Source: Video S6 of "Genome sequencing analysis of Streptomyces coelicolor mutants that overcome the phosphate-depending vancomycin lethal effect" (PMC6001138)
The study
The author selects mutants of the filamentous bacterium Streptomyces coelicolor on medium containing phosphate and vancomycin, an antibiotic that acts on the cell wall, sequences them, and compares their antibiotic resistance and growth with those of the parent strains.

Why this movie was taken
It is one of six films, one per strain (parents W1 and W2; mutants L1, L2, L4 and L5). This one shows L5, selected from W2 (strain M145 carrying the vanJ promoter-neo reporter plasmid pHJH4) and carrying a point mutation in vanS, the sensor kinase gene of the vancomycin resistance cluster. Spores were loaded into a CellASIC ONIX microfluidic plate under a constant flow of TSB medium without vancomycin. Single panel, transmitted light with a 100x oil objective (phase contrast in the text, bright field in the caption); no fluorescent marker. One image every 10 min for 20 h, played at 4 frames per second. No scale bar is given.

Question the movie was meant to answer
How do spores of this mutant grow over 20 h without antibiotic, and how does that compare with the other strains?

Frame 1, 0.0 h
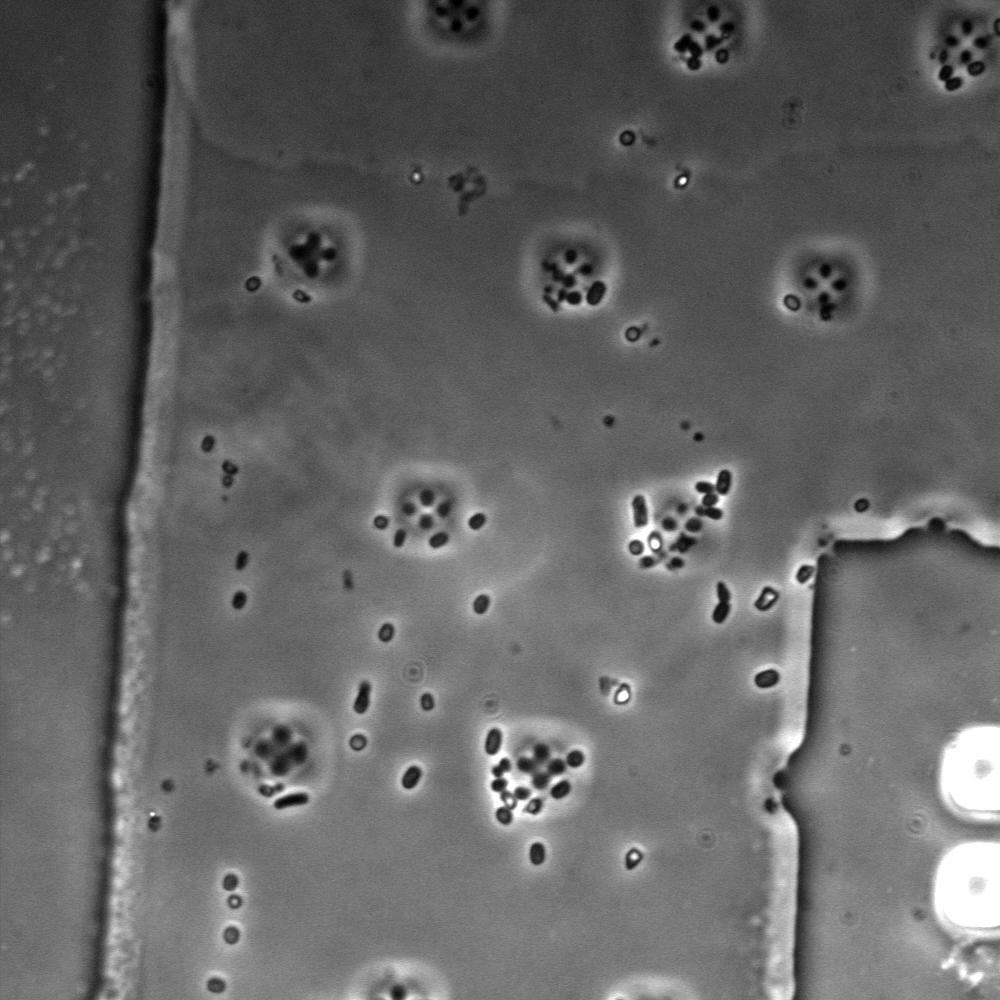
The L5 spores are at the start of germination, mostly still compact, single cells with no germ tubes. A *Streptomyces* spore is a walled resting cell holding one chromosome. In work on this genus, water and nutrients make it lose refractility, swell and restart metabolism. It then pushes out one or two germ tubes, which lengthen only at their tips, where DivIVA-organised complexes insert new wall, and later branch into a mycelium with few cross-walls.

That wall is vancomycin's target: the drug binds the D-Ala-D-Ala ends of its precursors. Normally, VanS senses vancomycin and activates VanR, switching on enzymes that make resistant D-Ala-D-Lac precursors; without drug, VanS keeps VanR dephosphorylated. A vanS mutation could leave this pathway on, but that is a guess here. Drug-free TSB tests whether L5 germinates and grows normally; ranking it needs the sister films.

Most spores are phase-dark ovals, alone or lodged around the chamber's repeating four-dot supports, so many may already have hydrated, although focus also affects this contrast. A few bright, refractile bodies could be dormant spores or debris. Several longer dark rods are probably unseparated spores or short chain fragments, since none has a thin outgrowth.

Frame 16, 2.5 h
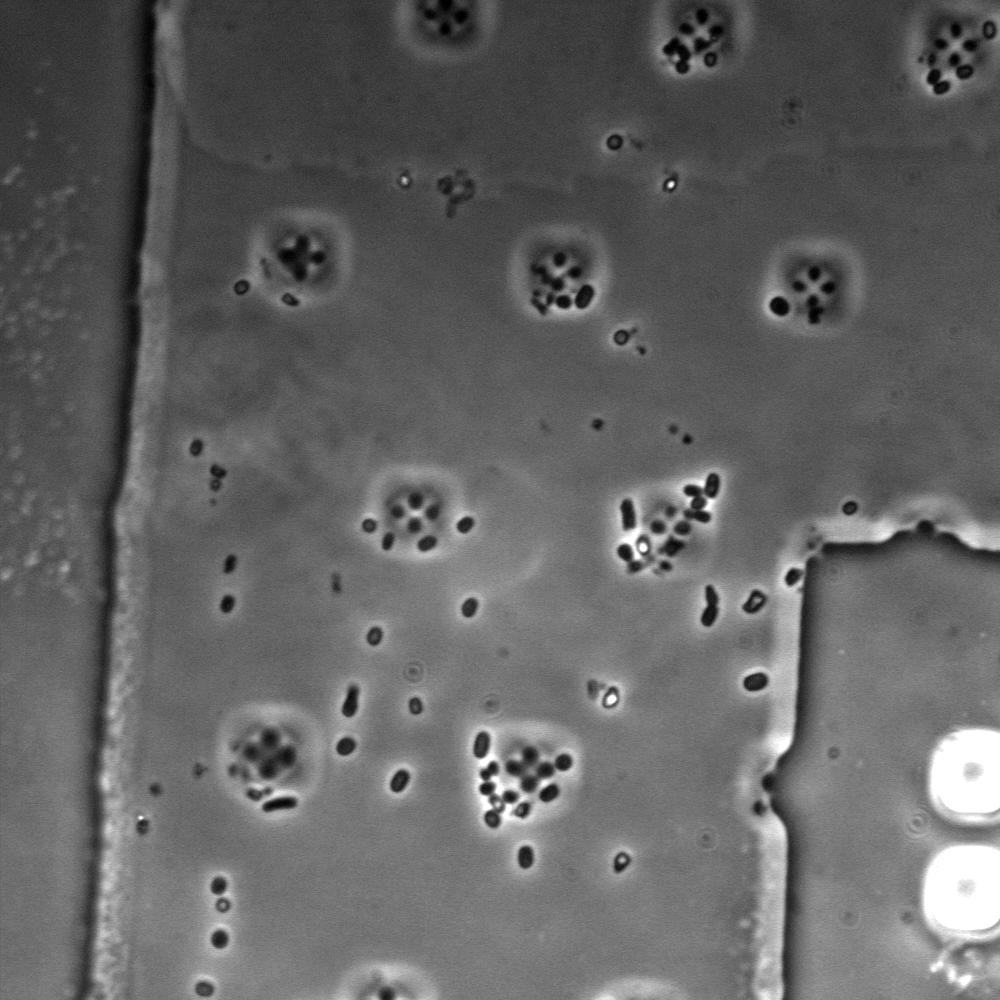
A minority of L5 spores are now darkening and swelling, the first visible steps of germination, and none has put out a germ tube. At least five have advanced: one at the edge of the large spore-laden cluster, three free in the chamber (two of them in the lower column), and one beside an upper support, whose outline has roughly doubled in area. Four began as rings with paler centres; the upper lower-column spore was already fairly dark and has only deepened. Neighbours in the same field stayed pale-centred, so a focus shift alone is unlikely.

The cluster-edge spore had filled in by about 0.7 h and the spore beside the upper support by about 1.5 h, whereas the lower one in the column darkened mainly between 1.2 and 2.0 h, so germination is asynchronous. In *Streptomyces* generally, this stage involves water uptake, trehalose breakdown and wall loosening before polar growth begins.

Most ovals and rods that were dark at the start barely changed. Darkness alone therefore does not show they are advancing: they may be preparing for outgrowth, arrested or dead. Only emerging tubes will tell.

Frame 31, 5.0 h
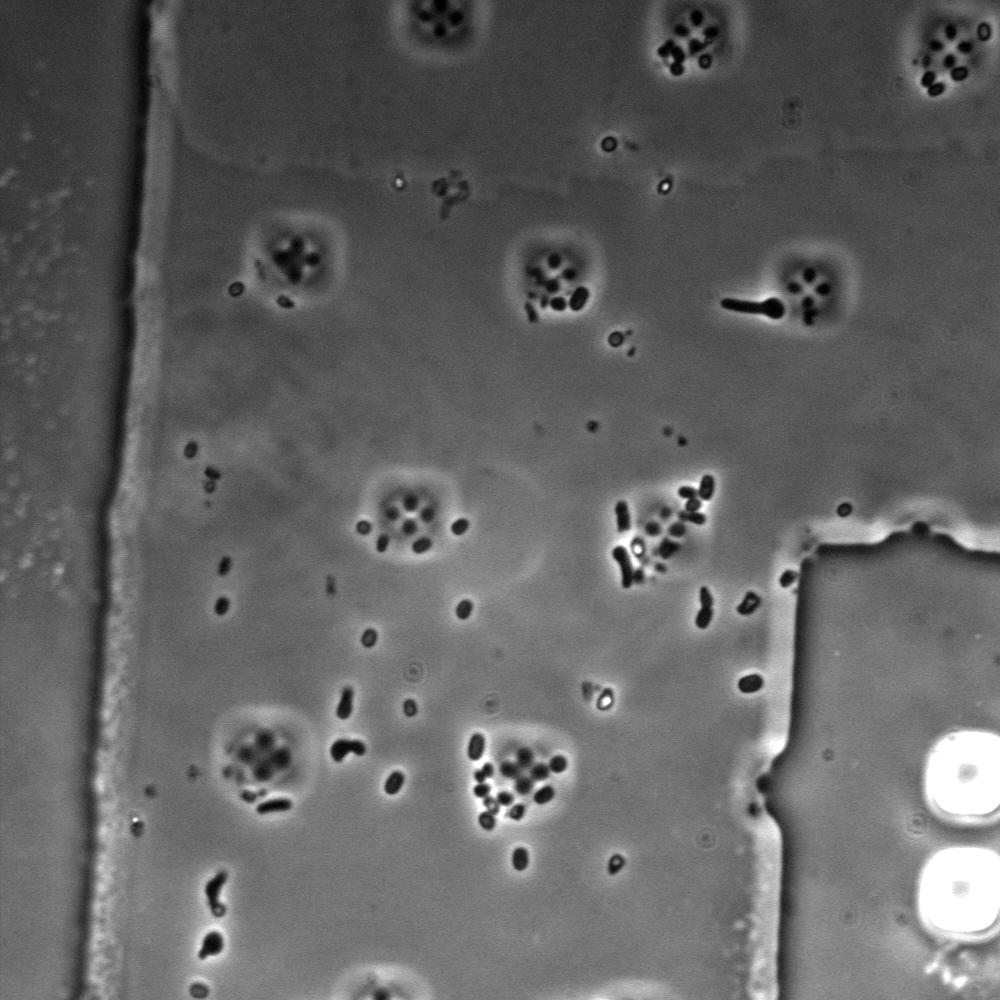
A small subset of L5 spores has now broken dormancy and switched to polarised growth: at least five have an outgrowth. The swollen spore beside the upper support leads. It became pointed on its free side by about 3.7 h and now carries a straight germ tube roughly two spore diameters long. Its round body keeps its size while the even-width tube lengthens, which fits new wall being added at the tip, probably by a DivIVA-marked complex.

The cluster-edge spore has stretched into a rod, a free spore has a bent tube, and two in the lower column have shorter outgrowths, the lowest emerging last. Early darkening and swelling did mark spores that would germinate, whereas most ovals and rods that were already dark remain unchanged and may be delayed, arrested or dead.

The vanS mutation therefore does not block germ-tube emergence without drug; whether it delays or limits it cannot be judged from this film alone.

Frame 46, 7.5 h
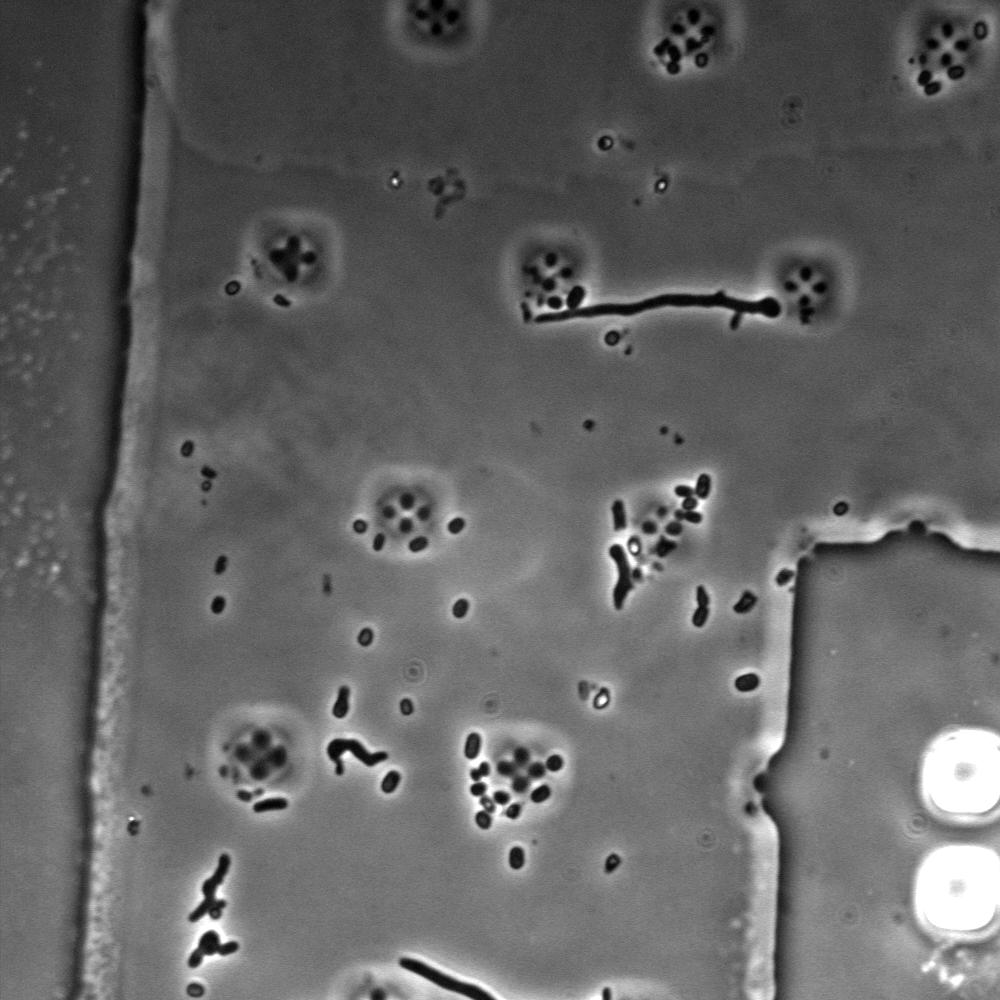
The leading L5 germling has passed from a germ tube to a young branching hypha, and its growth is accelerating. Its tube is now over four times longer, with the tip advancing more than twice as fast at the end of the interval as at the start. One tip is probably drawing on precursors made along an ever-longer cell. A side bump appeared near the spore by about 7.0 h, and a short branch stands on the opposite flank by 7.5 h. In *Streptomyces* generally, DivIVA foci on the lateral wall set up such new tips.

The free bent germling and the two lower-column germlings have also gained extra outgrowths but remain much shorter, while the cluster-edge cell has slowed since about 6.3 h. A vigorous hypha has grown in from outside the field. L5 can therefore extend and branch without drug, but vigour varies widely between cells, and most other ovals remain unchanged, making simple delay less likely.

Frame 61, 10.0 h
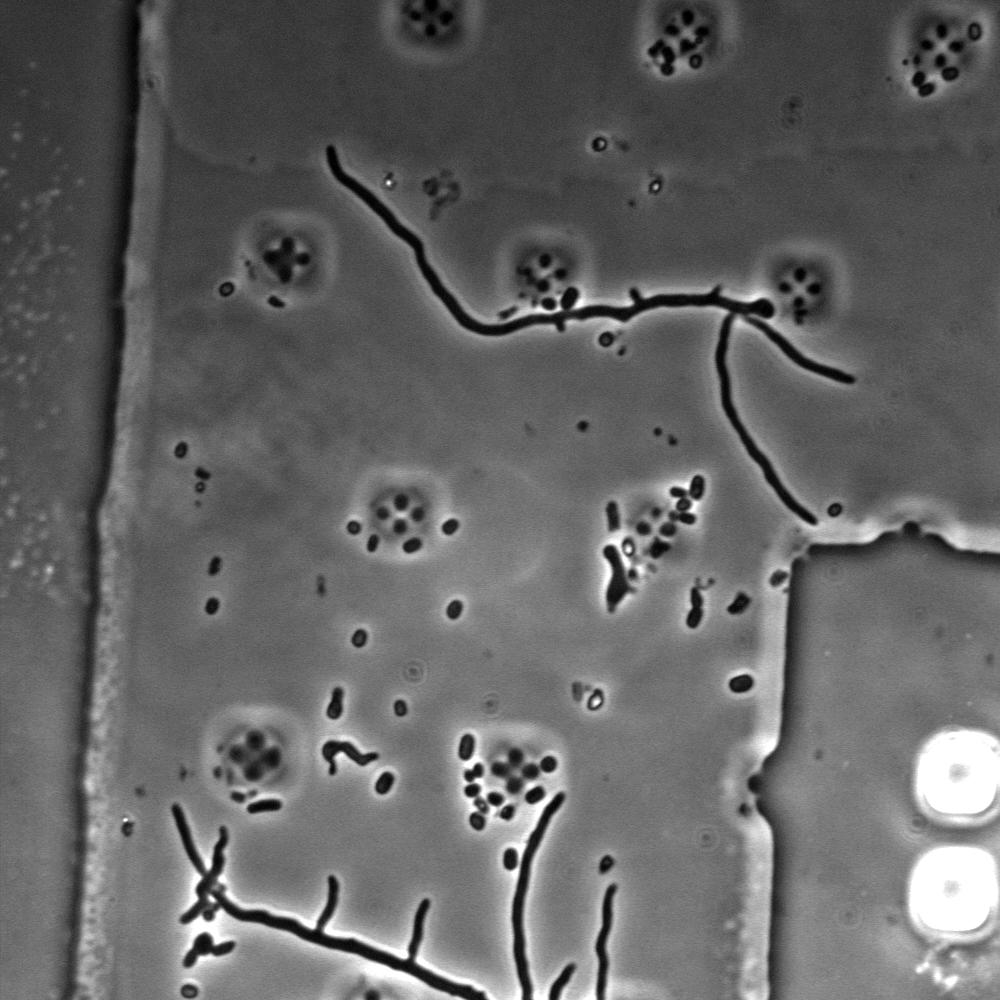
The leading L5 germling now grows mainly by multiplying its tips. Its main tip has levelled off at a nearly steady speed, suggesting that a single tip can insert wall only so fast. The first branch has become a long hypha, a second emerged beside its base around 8.5 h, and new side bumps line the older stem, probably new polarity sites; the oldest bump is still a stub. Hyphae arriving from below the field are similarly vigorous; one met the upper lower-column germling, bent across it and grew on beyond, leaving two branches well behind its tip.

Other germlings faltered. Between 8.2 and 8.3 h the free bent cell abruptly became thinner and paler and grew no more, so it probably lost turgor and cytoplasm through a wall or membrane breach. In the same step the arms of the lowest lower-column germling also paled, then largely recovered over the next 40 min, which may be a brief turgor loss; their other neighbours kept their contrast. A shared local disturbance is possible. The cluster-edge cell widens instead of elongating, perhaps from misplaced wall growth. The lower-column germlings barely extend. Drug-free L5 thus combines robust hyphae with early failures, but whether *vanS* contributes needs the sister films.

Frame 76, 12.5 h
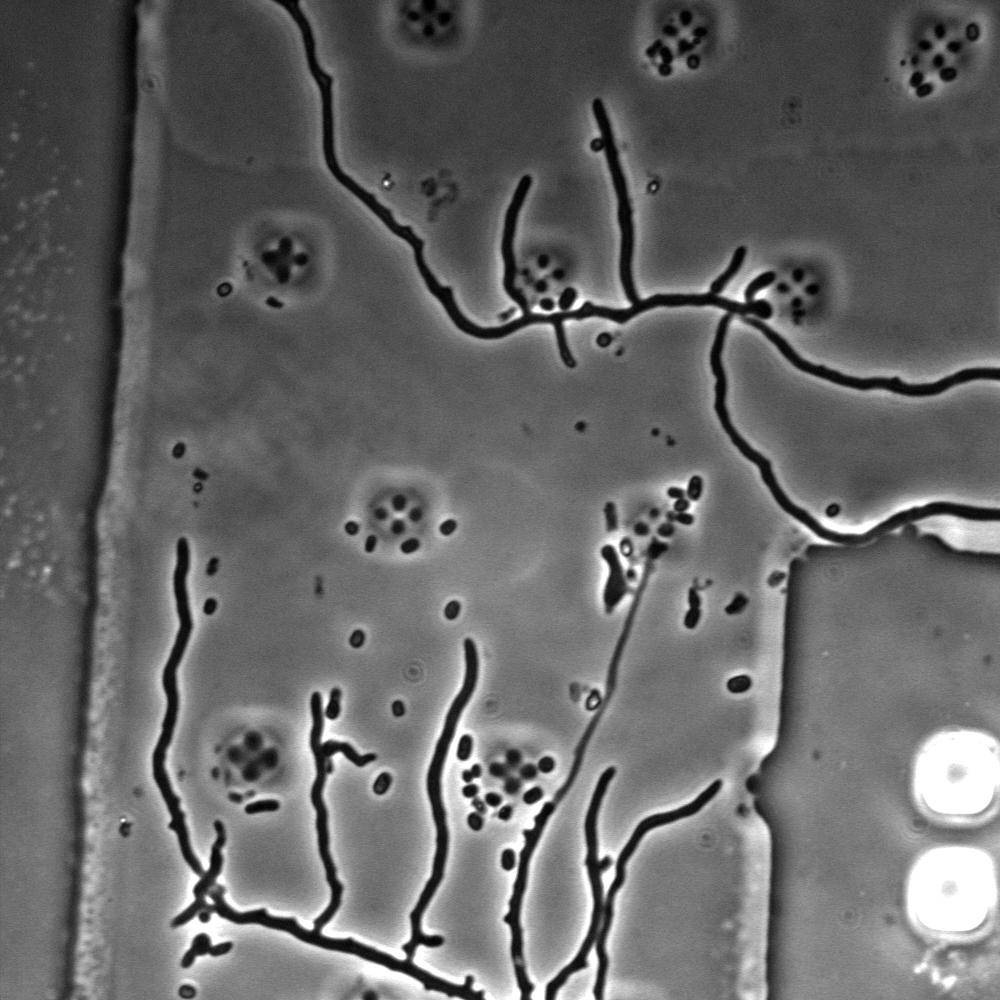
Cross-walls now show their value: the longest L5 hypha entering from below lost only its terminal compartment. Between 12.3 and 12.5 h the stretch reaching into the large spore cluster turned thin and pale, leaving a wall ghost, while everything behind one abrupt boundary stayed dark. The terminal compartment probably lost turgor and cytoplasm through a breach, and a septum there confined the leak. The trigger is unknown, and nothing here ties it to *vanS*.

The leading germling's side bumps were indeed new tips: at least four are now branches, and even its oldest bump, a stub since about 6.8 h, began to grow near 11.8 h. The branch on the lower flank stalled near 11.5 h and its end has since turned mottled and paler. Its main tip and both early branches have left the field.

From about 11.5 h the visible tips slowed progressively, to between a quarter and a half of their earlier speed by 12.5 h, in hyphae with no visible connection. This suggests a shared cause, perhaps changing medium, oxygen or temperature, although more tips competing for precursors within each mycelium could contribute. A few small side bumps appeared on the older stretches meanwhile. The ungerminated spores remain unchanged.

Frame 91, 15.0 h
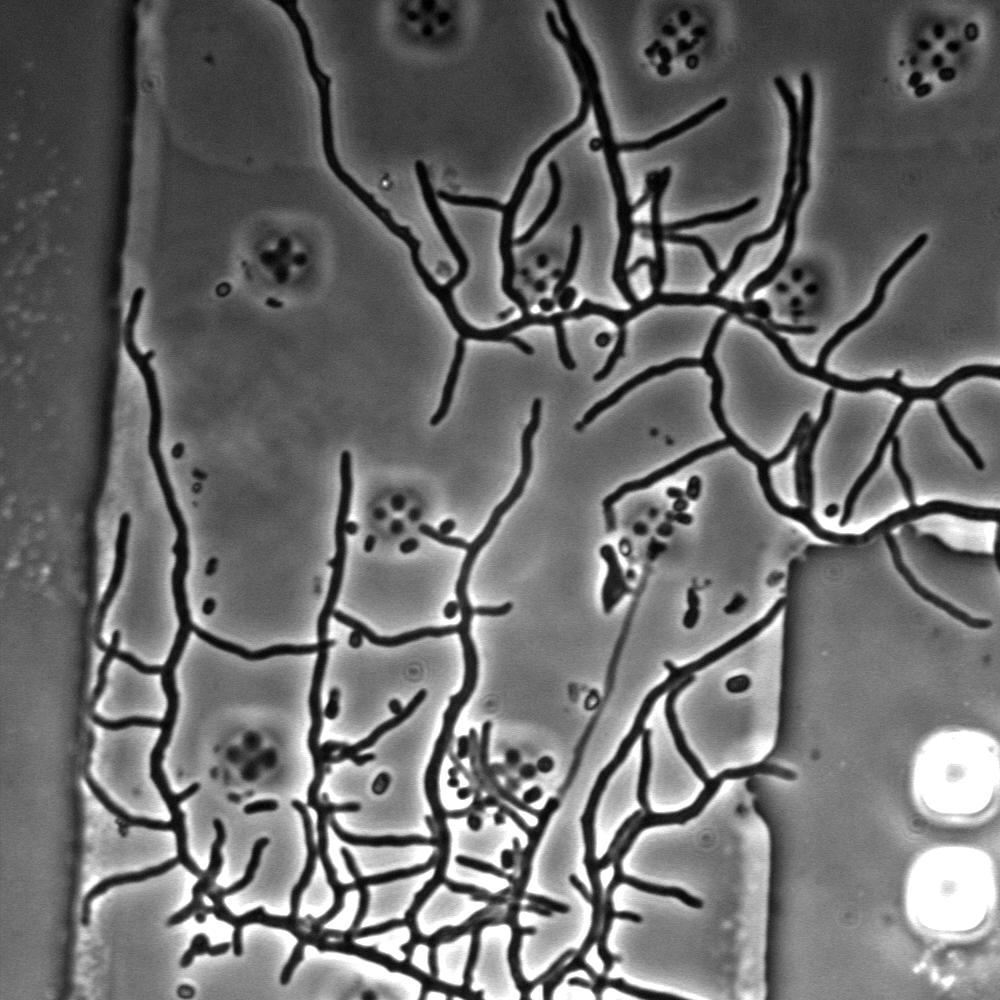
The L5 hyphae have answered their shared slowdown with a burst of branching. A few side bumps formed while the tips were slow, then many more grew out almost together, around 13.0 to 13.3 h, along hyphae with no visible connection, and many are now long branches. The older main tips near the chamber edge and mid-chamber sped up over the same hours and by 15.0 h were at least as fast as before the slowdown, roughly four times their slowest pace. Tips sped up while multiplying, which weakens my competition idea and favours a temporary shared change. In *Streptomyces*, the kinase AfsK phosphorylates DivIVA, and excess AfsK breaks up the tip complex [PMC13432765]; disturbed tip wall synthesis can raise its activity and promote new branch sites. That may have happened here, but these tips slowed without visibly breaking up.

The hypha that lost its terminal compartment regrew from the dark stretch just behind the ghost, sending a tuft of branches through the nearby spores. That compartment is therefore alive, supporting containment of the leak by a septum.

The leading germling's stalled lower branch has not resumed, the cluster-edge cell has not elongated, and ungerminated spores look unchanged even where hyphae pass them.

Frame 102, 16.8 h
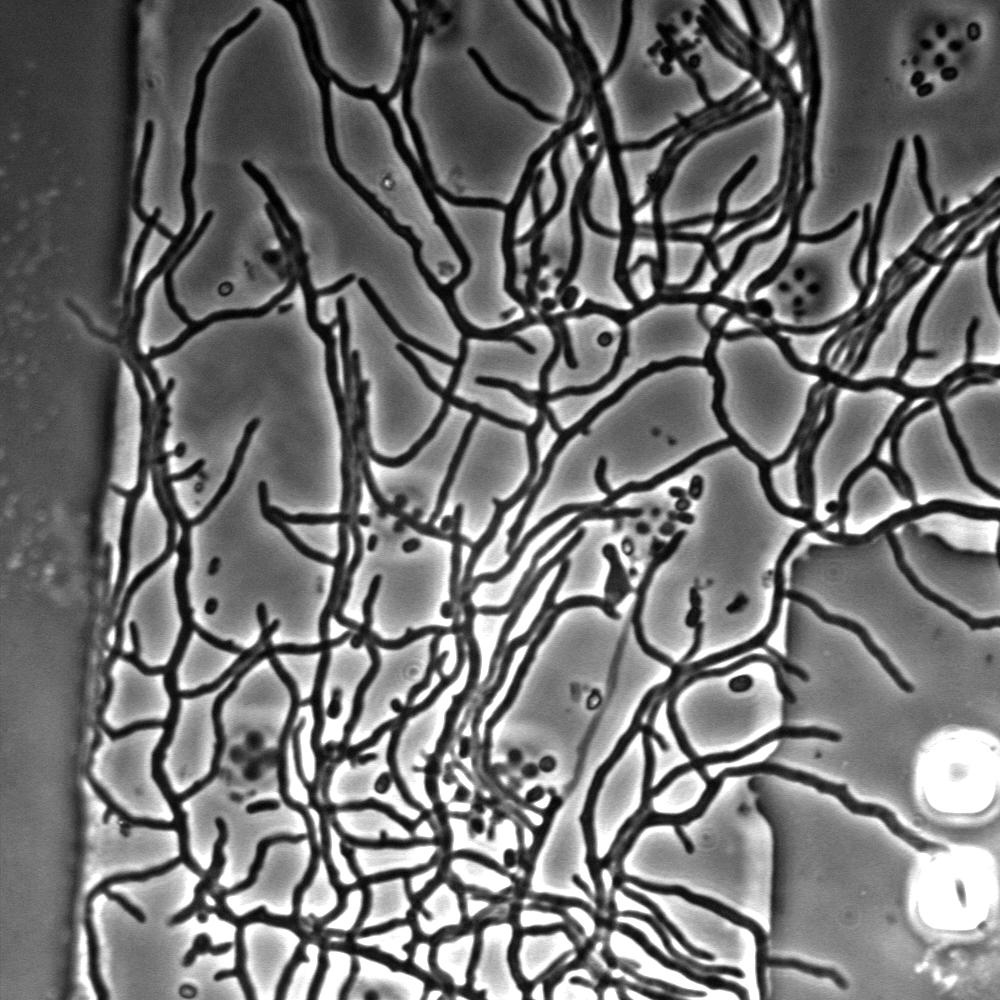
The L5 mycelium is now filling the space it enclosed, and growth has become a matter of tip number: new bumps keep appearing along hyphae left and right of mid-chamber and become branches, so biomass climbs although each tip's speed is limited. The mid-chamber main tip advanced at a nearly steady pace or slightly faster throughout, supporting a temporary slowdown rather than lasting exhaustion.

Hyphae also gather into bundles. Cross-branches reaching the mid-chamber hypha turned and grew alongside it, one by about 15.3 h and another, which crossed the nearby support, after 16.0 h. Physical guidance of a flexible tip by the neighbouring wall could explain this; tip-made glucans, known to promote hyphal adhesion in *Streptomyces*, may help. No fusion is shown.

Other hyphae push beyond the chamber's side edges. The regrown tuft has extended well past its spore cluster, while the ghost, the leading germling's stalled branch and nearby ungerminated spores remain unchanged.

